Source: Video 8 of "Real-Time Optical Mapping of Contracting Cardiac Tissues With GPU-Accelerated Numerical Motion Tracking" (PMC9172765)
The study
The authors compare five open-source, GPU-run optical flow algorithms for tracking and compensating tissue motion in voltage- or calcium-sensitive fluorescence videos of contracting hearts and heart cell cultures, recorded without drugs that block contraction.

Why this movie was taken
It compares the algorithms on one recording of a contracting culture of cardiomyocytes differentiated from human induced pluripotent stem cells. The culture is stained with the voltage-sensitive dye FluoVolt, whose fluorescence rises with depolarisation, and was filmed at 40 fps with 800 × 800 pixels. Columns are labelled Original (not compensated), Farnebäck, LK (Lucas-Kanade), Brox, NVIDIA and TV-L1 (output after each algorithm). The top row appears to be the grey-scale fluorescence video; the bottom row appears to be the same videos with each pixel's brightness normalised over time in a sliding window (stated as 4 s or 6 s for the related figure). No clock or scale bar is visible; crop and playback speed are not stated.

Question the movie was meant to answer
How do the video and the normalised signal map look after each algorithm, compared with the original?

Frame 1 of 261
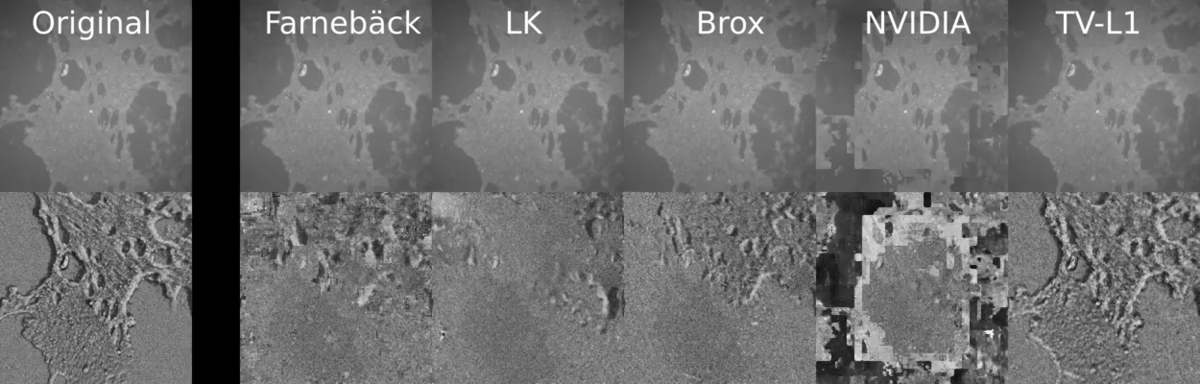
The system is a sheet of human stem-cell-derived cardiomyocytes, interrupted by dim gaps that are probably cell-free or sparsely covered. In such cultures, inward sodium and calcium currents depolarise each cell, gap junctions pass the excitation to neighbours, and calcium entry triggers further release from internal stores, which drives the myofilaments to shorten. FluoVolt in the membrane should brighten with the voltage upstroke. Because contraction is not blocked, the shortening cells also drag bright membrane and dark gaps across fixed pixels, and the experiment asks which algorithm can separate that movement from voltage.

The sheet is probably displaced from its average position now: in the uncompensated normalised map, paired light and dark rims outline the sheet's edges and holes, while the large gaps stay flat. One frame cannot say whether the cells are shortening or relaxing. After Farnebäck, LK and Brox, much of this relief is gone, especially in the lower sheet, where a faint, slightly darker patch remains. Cells there are probably at rest, but their paler surroundings need not be depolarised: normalisation sets resting membrane dark only where the voltage swing is large against the noise. No wavefront is clear yet. TV-L1 keeps most of the relief, so motion still dominates its map. The NVIDIA output breaks into blocks around a smoother centre; those sharp steps are tracking failures, not electrical boundaries.

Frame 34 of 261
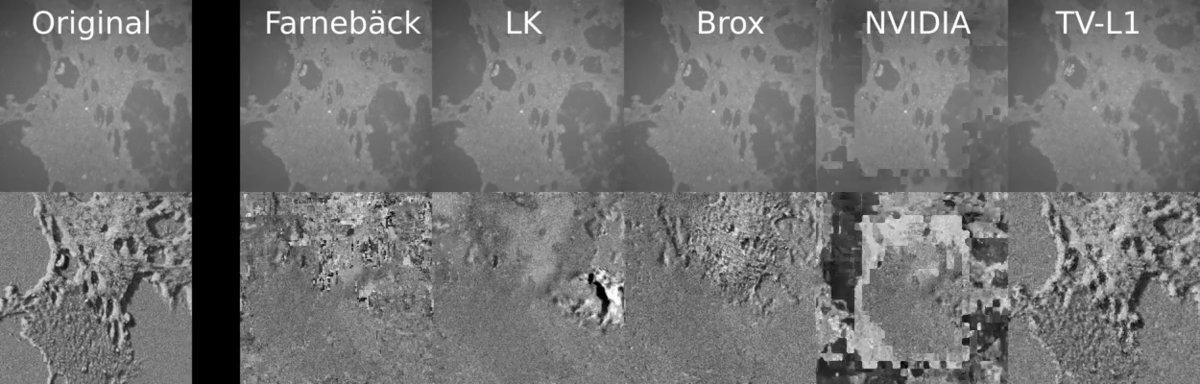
The culture finishes relaxing from an earlier beat, rests, and then starts a new one. Over about the first ten frames the sheet slides left and its thick rims thin, so the starting displacement was a late stage of relaxation rather than rest. The sheet then lies still until about frame 23. The fine relief that remains shows that even the relaxed position differs from an average that includes contractions.

Depolarisation enters the view near frame 25: FluoVolt brightens at the top, left of centre, in the uncompensated map as well as in LK, Farnebäck and Brox. The wave then spreads rightward and down, reaching the hole cluster by now, where NVIDIA's centre also brightens faintly. The sheet starts to move a frame or two before that first brightening, so cells beyond the view probably contract first and pull on it. Everything is drawn up and left; the right-hand gap's light rim turns dark as its edge is pulled from the gap, and the unexcited lower sheet is stretched by about 2%. In other stem-cell-derived sheets, too, part of the sheet may be passively stretched (PMC7511828). The lower sheet's darker patch fades during this pull, so that fading is more likely residual motion than voltage.

LK's stark black-and-white spot at the right-hand gap is a tracking failure. Faster movement leaves dense mottling in the upper sheet after Farnebäck and Brox, while TV-L1 still mirrors the uncorrected motion.

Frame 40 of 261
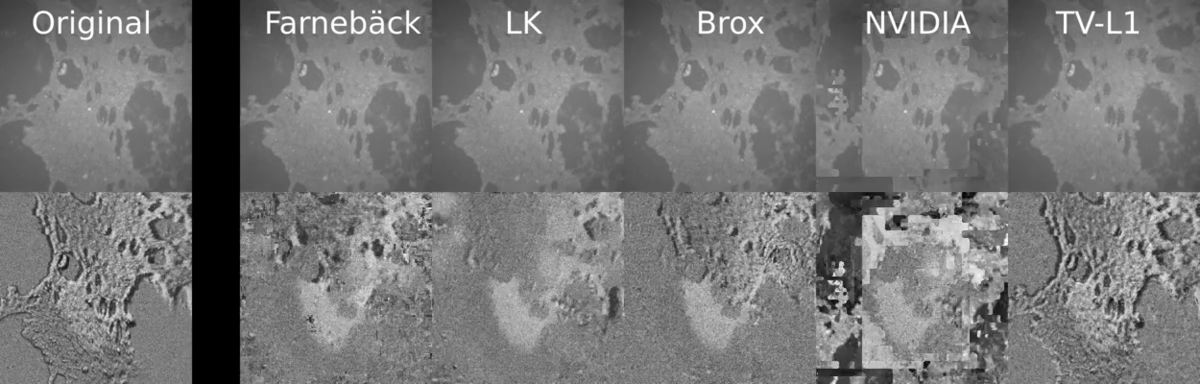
A wave of depolarisation is now travelling down the sheet. In this stretch, membrane FluoVolt brightens first beside the cluster of holes in mid-sheet, and the bright area then fans out into the quiet lower cells, downward and also leftward toward the left-hand hole. LK, Farnebäck, Brox and NVIDIA's centre all show this patch with a similar advancing edge, so voltage explains it better than any one tracker's error. The stepwise advance fits each cell's inward current exciting the next through gap junctions, and it strengthens the earlier reading that activation came from above.

Behind the front, part of the upper sheet has darkened again after LK, which probably marks repolarisation, though residual motion could contribute.

In the uncompensated map, the thick rims around the upper holes and right-hand gap have thinned while streaks appear in the lower sheet. The upper sheet has been carried most of the way back from its extreme position, yet the distance across it is still near its shortest, about 4% below rest. It is therefore not yet relaxing; shortening cells beside and below the holes are probably pulling it down and to the right. TV-L1 still mostly reports this movement.

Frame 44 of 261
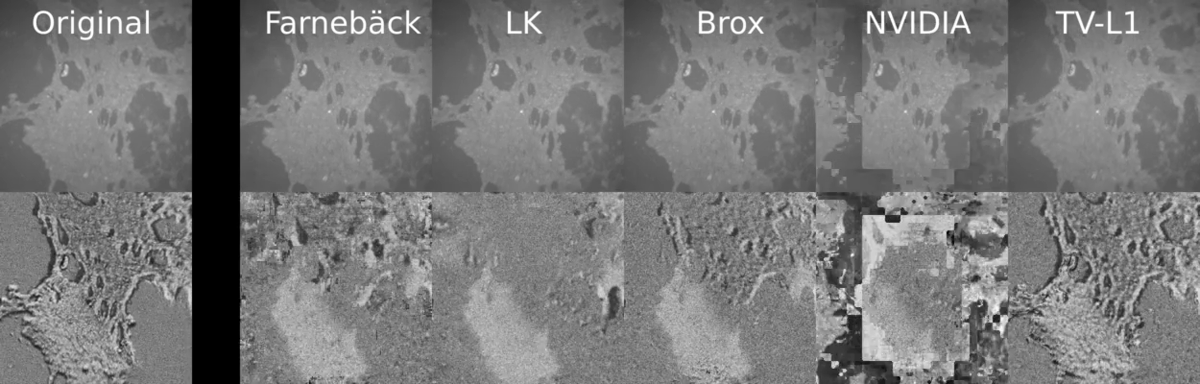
The depolarisation wave has swept through the lower sheet while cells behind it repolarise. The FluoVolt-bright patch extends frame by frame from mid-sheet to the bottom of the view after LK, Farnebäck and Brox, and its front no longer has quiet cells visibly ahead of it. Meanwhile the bright arm beside the hole cluster and the glow in the upper right sheet fade in LK. This order, earlier-lit cells dimming first, strengthens the repolarisation reading: probably potassium currents are restoring resting voltage there as inward current still holds the lower cells depolarised. NVIDIA's centre shows the same shift more faintly inside persistent block errors.

Contraction follows two to three frames behind the voltage. The lower sheet, stretched until a few frames ago, has now shortened by about 4% along its length, and its streaks become coarser and stronger in the uncompensated map. The upper sheet's left part has been carried past its resting position, down and to the right, while the distance across the upper sheet stays about 4% short. Pull from the contracting lower cells explains this, and the rim of the right-hand gap turning light, better than relaxation of the upper sheet. TV-L1 keeps both motion signals.

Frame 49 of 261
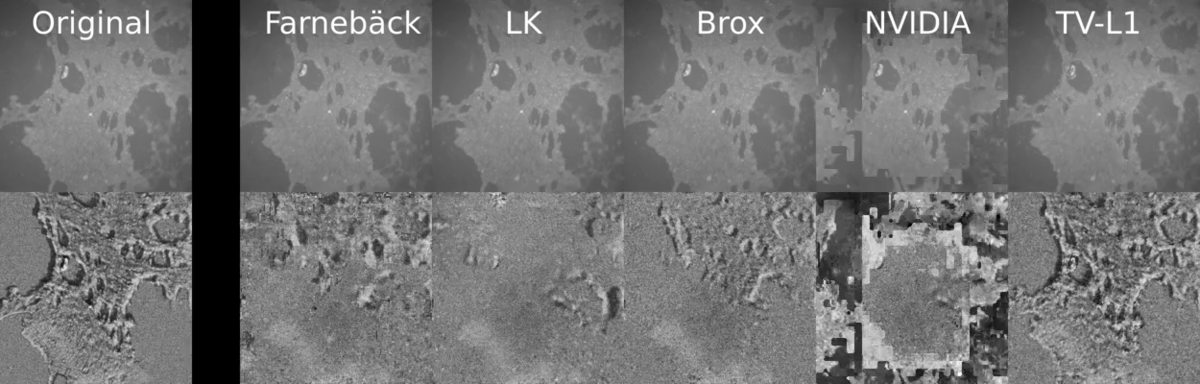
The lower sheet is now repolarising, so the excitation that crossed it is ending. The FluoVolt-bright patch loses its upper, mid-sheet part first, then shrinks toward the lower left and bottom, leaving a similar half-faded remnant there after LK, Farnebäck and Brox. The cells excited first recover first, so the wave's back follows its front down the sheet. Inward calcium current is probably switching off while outward potassium currents pull the membrane back toward rest.

Behind that back, mid-sheet cells fall slightly darker than their surroundings in all three maps, like the darker patch at the start. This supports reading that patch as resting membrane. NVIDIA's centre also loses its lower-left glow, although its bright border remains a tracking error.

Mechanically the lower sheet is only just past its peak: it was shortest, by about 6%, near frame 47, and has barely begun to lengthen as its relief softens. The upper sheet now lies farthest down from its resting place, which its strong rims reflect, so the contracting lower cells are still pulling on it. TV-L1 still mirrors that movement, and mottling persists beside the right-hand gap after LK.

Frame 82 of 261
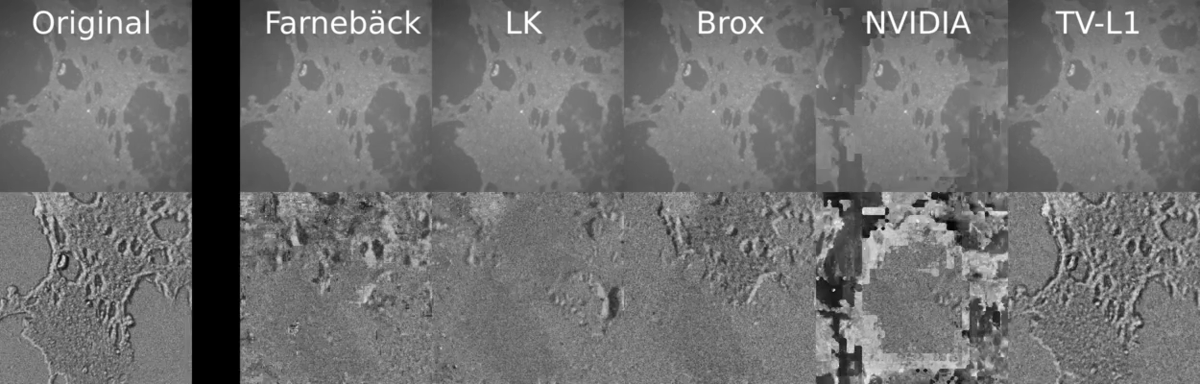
The sheet finishes its electrical recovery, relaxes more slowly and, in the last frames, receives a second wave. The last FluoVolt-bright remnant at the bottom of the lower sheet disappears soon after the previous frame. LK, Farnebäck and Brox then show those cells slightly dark and steady for most of the interval, as expected if potassium currents hold the membrane near rest.

Movement outlasts the voltage signal. The lower sheet regains almost all its length by about frame 57, some seven or eight frames after its last cells repolarise, as cells probably pump calcium back into stores and out through sodium-calcium exchange. Yet the whole sheet then swings to the right, farthest near frame 60, and its rims thin only by about frame 75. Elastic recoil or pull from tissue beyond the view probably causes that late swing.

A glow in LK's upper-left corner, over the gap, comes and goes near frame 60 without spreading; Farnebäck and Brox show no clear counterpart, so it is probably a tracking error. Near frame 81 a different patch brightens at the top, left of centre, in LK, Farnebäck, Brox and the uncompensated map. It lies where the first wave entered about 56 frames earlier, so a second wave is entering. The sheet again starts to move about a frame before it.

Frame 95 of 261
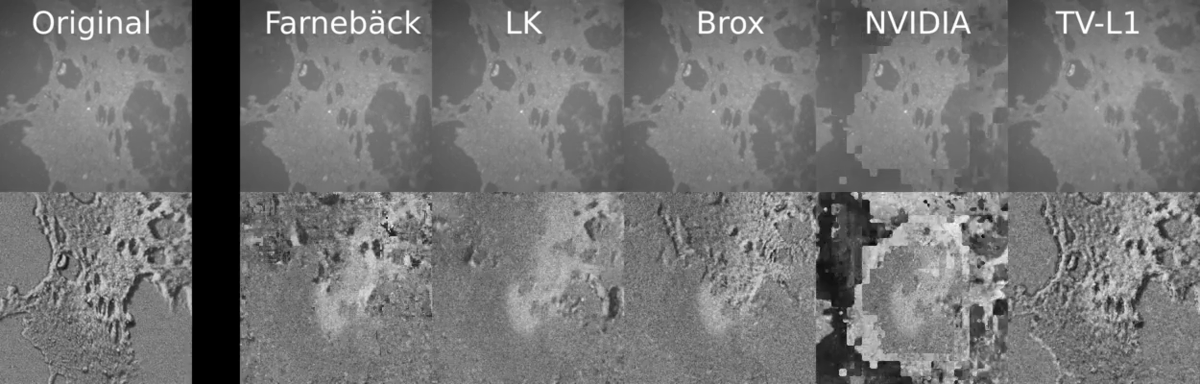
A second beat is crossing the sheet by much the same route as the first, so one pacemaking region, probably beyond the top of the view, may be driving both. In LK the newly lit patch spreads rightward and down through the upper sheet and reaches the hole cluster near frame 90, about eight frames after it entered. Depolarised cells then form a bent band past the holes into the lower sheet. Farnebäck, LK, Brox and NVIDIA's centre agree on its leading patch, which supports voltage, while cells farther down stay dark and unexcited. The front stands about 56 frames behind the first wave's at the same place.

Behind the front, the upper sheet's left side dims again in LK, probably through potassium-driven repolarisation, while the upper right stays bright.

Local contraction trails the front. Upper-sheet cells begin to draw together near frame 85 and are now close to their greatest shortening, about 4.5%, while the unexcited lower sheet is pulled slightly longer. In the uncompensated map, the right-hand gap's rim turns thick and dark, as in the first beat, then lighter and streaked as the wave moves lower. TV-L1 repeats this motion.

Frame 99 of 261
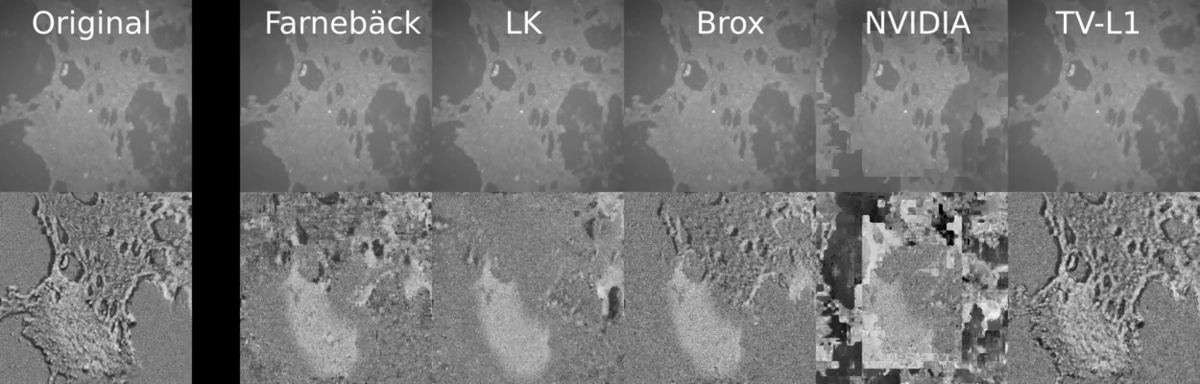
The second depolarisation wave has now crossed most of the lower sheet, while the cells that carried it there repolarise. The FluoVolt-bright patch lengthens frame by frame from below the holes to the bottom of the view after Farnebäck, LK and Brox, and more weakly in NVIDIA's centre. From beside the hole cluster the wave also fans leftward and slightly back up toward the left-hand hole, as in the first beat. Upper-sheet cells just across that hole were excited about ten frames earlier, so the wave reached these cells by a detour. The holes and thin bridges between probably conduct too poorly for a direct crossing; refractory tissue is less likely, since these cells had rested since the previous beat.

Behind the wave, the arm beside the hole cluster and LK's upper-right glow fade, consistent with repolarisation.

Contraction again follows excitation: the uncompensated map gains coarse, strong streaks across the lower sheet, which shortens from about frame 97, and TV-L1 keeps them. The patch reaches the bottom about 56 frames after its counterpart in the first beat, by a similar route, which supports a repeating pacemaker, though two beats cannot establish a steady rhythm.

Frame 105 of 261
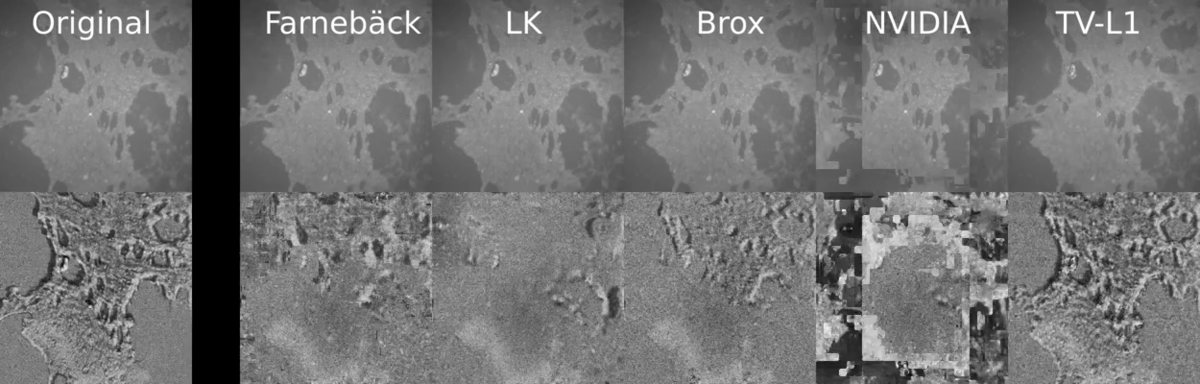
The second wave is ending as the lower sheet repolarises. Depolarisation first reaches the remaining cells: the FluoVolt-bright patch widens to the sheet's left edge and along the bottom after Farnebäck, LK and Brox. At the same time its mid-sheet part fades, and the patch then narrows to a faint lower-left remnant. The mid-sheet cells, excited earlier, recover first and turn darker than their surroundings, probably as calcium current switches off and potassium currents dominate. With gaps or the sheet's edge ahead and probably refractory cells behind, the wave has nowhere to go, and no re-entry appears.

The first beat left a similar remnant about 56 frames earlier, matching the spacing at the bottom of the view, so both conduction and recovery repeat closely. NVIDIA's centre loses its lower-left glow too, but its bright border remains a tracking error.

In the uncompensated map and TV-L1, the lower sheet's streaks soften while thick rims persist above, so the sheet remains displaced as its voltage recovers.

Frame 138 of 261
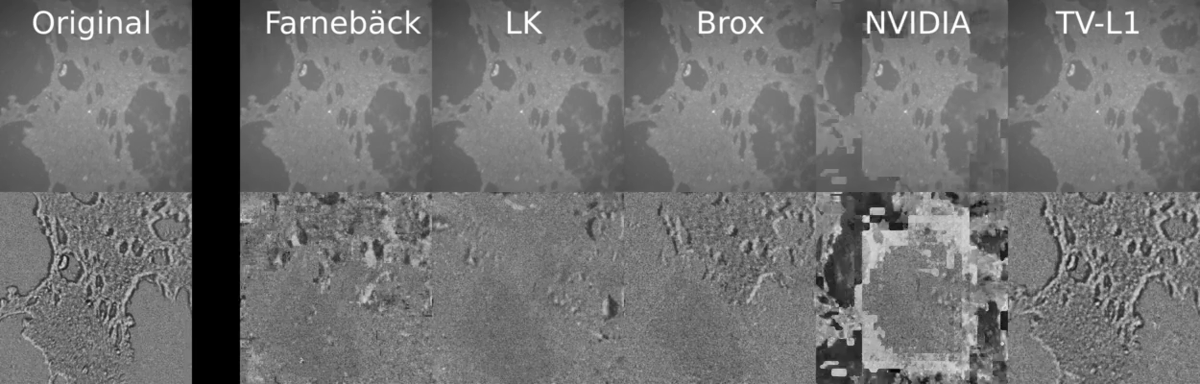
The culture has gone from the end of its second beat into rest: it recovers electrically first, then settles mechanically. The last depolarised cells at the lower left repolarise within the first few frames, as their FluoVolt-bright remnant vanishes after Farnebäck, LK and Brox. The lower sheet then stays uniformly a little dark, as expected if potassium currents hold those membranes near rest, and no new wave follows. A brief spot in LK's upper left appears and disappears without spreading, so I do not read it as excitation.

Relaxation again takes longer. The lower sheet regains most of its length by about frame 114, but the whole sheet again swings to the right before returning, so the thick rims in the uncompensated map and TV-L1 thin over roughly 20 frames into a fine relief that then barely changes. This steady relief matches the quiet stretch before the first beat, supporting my reading that it marks the relaxed sheet's offset from its average position. Cells have probably returned most of their calcium to stores or exported it. NVIDIA's bright border persists in this quiet sheet, so it reflects neither voltage nor ongoing contraction. If the 56-frame spacing held, the next wave would be entering at the top about now, but none is visible yet.

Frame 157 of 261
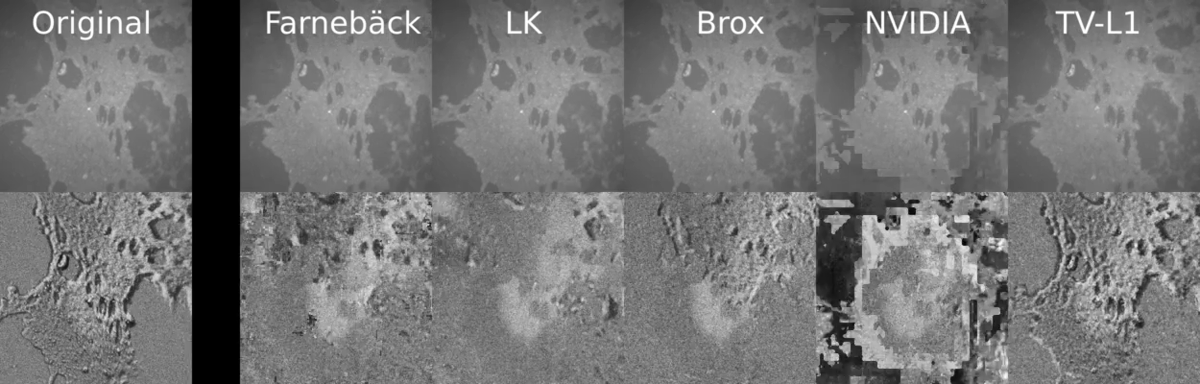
A third beat has begun, later than the first interval predicted, and its wave is entering the lower sheet. FluoVolt brightens at the top of the view near frame 143, and LK shows it spreading through the upper sheet to the hole cluster before any lower cells light up. This repeated sequence strengthens the view that the upper glow is early excitation from a pacemaker beyond that edge. Depolarised cells then form a rounded patch below the holes, still joined to a bright arm toward the upper right. Farnebäck, LK, Brox and NVIDIA's centre agree on this front, and the cells below it remain quiet.

LK's upper middle is already dimming, probably as potassium currents repolarise it. The front is slightly ahead of where it stood at frame 95, and this interval is about 62 frames, against 56 before. The delay was already present when the wave entered at the top, so the source probably fired later.

The sheet moves up and left as the wave enters, about a frame before the top brightens, and the upper cells then shorten locally: in the uncompensated map, relief thickens and the right-hand gap's rim darkens, then thins as the sheet is carried back. The unexcited lower sheet is dragged along and slightly stretched, but keeps its fine grain longest.

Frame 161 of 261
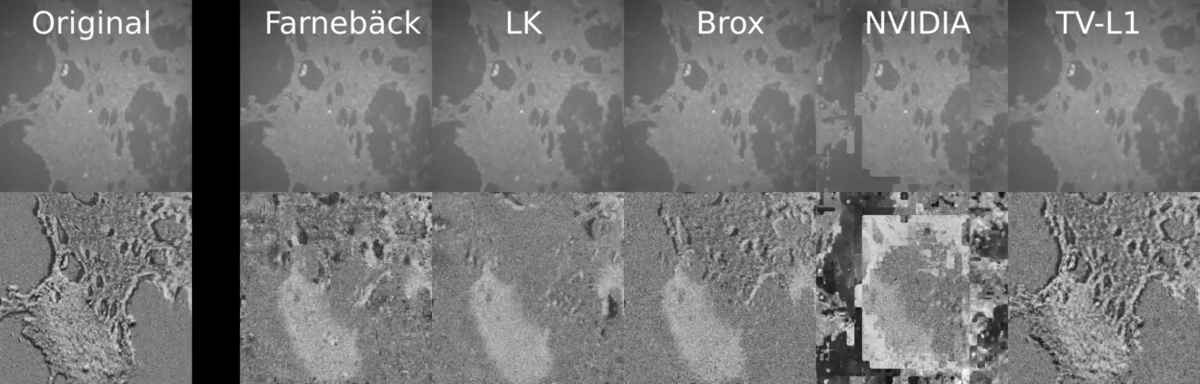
The third depolarisation wave has run the length of the lower sheet, while the cells that fed it repolarise. After Farnebäck, LK and Brox, the FluoVolt-bright patch lengthens frame by frame to the bottom of the view, and it also creeps up toward the left-hand hole, as in both earlier beats. A turning path that recurs is probably set by fixed tissue structure rather than a chance block. LK's upper-right arm fades first, and NVIDIA's centre weakly shows the same shift toward the lower left.

The wave crosses this stretch in about five frames, as before, but arrives about 62 frames after the second wave; the first two were about 56 apart. Conduction has therefore changed little, and the pacemaker probably fired later this time.

Coarse streaks advance down the lower sheet close behind the front in the uncompensated map and TV-L1, so contraction is recruited with little delay. Bright spots beside the right-hand gap are probably residual motion.

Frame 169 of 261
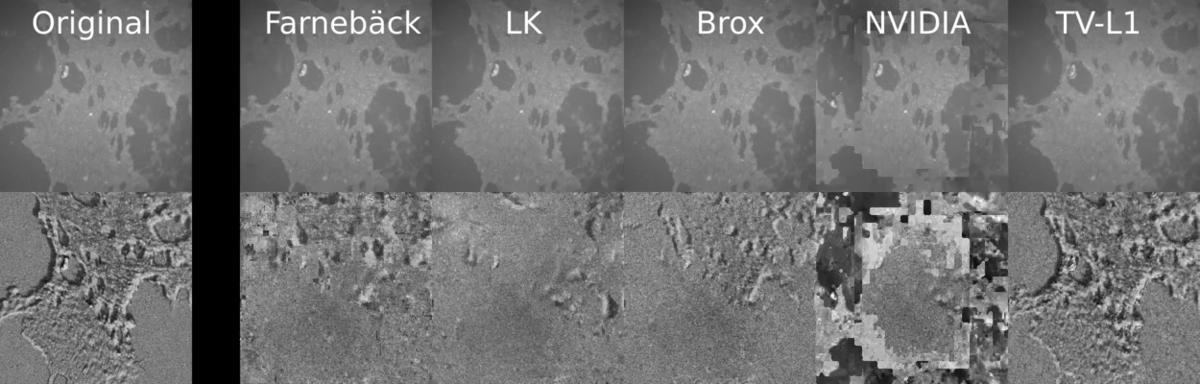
The third wave is ending: the last cells of the lower sheet depolarise, then recovery sweeps over them in the order they were excited. After Farnebäck, LK and Brox, the FluoVolt-bright patch first widens to the sheet's left edge. Mid-sheet cells then darken while the left edge and bottom stay bright, and the lower-left remnant is gone within another few frames. Recovery sweeps across faster than excitation did, because the last cells reached, along the left edge, stay bright for only about five frames at half height against about seven in mid-sheet. Cells there have probably shorter action potentials: neighbours already repolarising may draw them down, as in rat hearts, where late-activated regions have shorter action potentials, though pig ventricle showed little such difference (PMC3792354). A local difference in the cells is also possible. The remnant appears about 61 frames after the second beat's, so the whole beat came later while its recovery pattern held.

The same fading lower-left glow shows faintly in the uncompensated map and TV-L1, which argues that it is voltage rather than something the trackers created.

Thick rims and lower-sheet relief persist there after the glow has gone, so the cells are still relaxing mechanically. LK's faint upper glow does not spread and is probably residual motion.

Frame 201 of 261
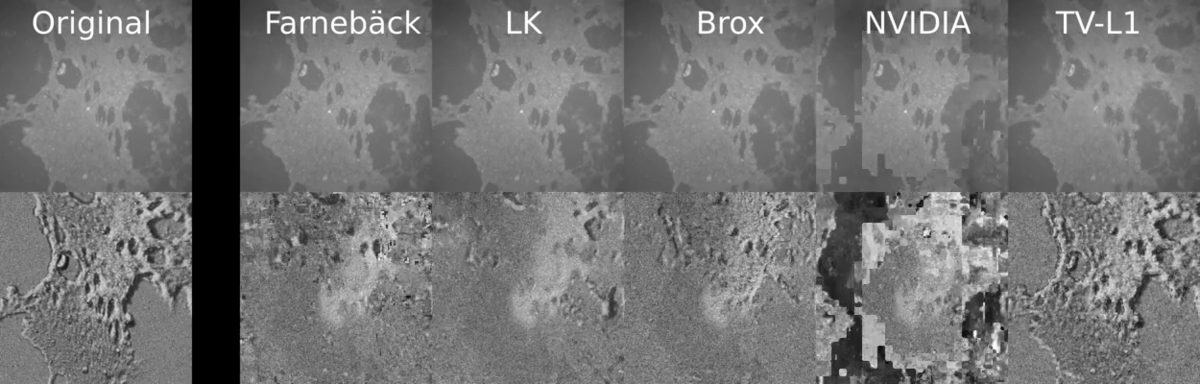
The sheet is carrying a fourth wave, which came early, before it had fully settled. In the uncompensated map the thick rims and lower-sheet streaks thin, but the sheet is still sliding back when it is pulled up and left again near frame 186, so the still spell seen after the second beat is missing. FluoVolt then brightens at the top near frame 187, spreads in LK through the upper sheet to the hole cluster in about nine frames, and soon afterwards the depolarised band has a rounded tip below the holes. Farnebäck, Brox and NVIDIA's centre show the same tip, while cells below remain at rest.

The wave follows the third by about 45 frames, against spacings of roughly 56 and 62 before, so the rhythm is irregular rather than steadily slowing. The familiar route suggests that the same pacemaking region probably depolarised sooner; a different source beyond the view remains possible. The path below the holes had evidently recovered enough to conduct.

The upper-right brightening also appears in the uncompensated and TV-L1 maps. By then coarser relief covers the upper sheet, whose cells have been shortening since about frame 193, after the wave entered them.

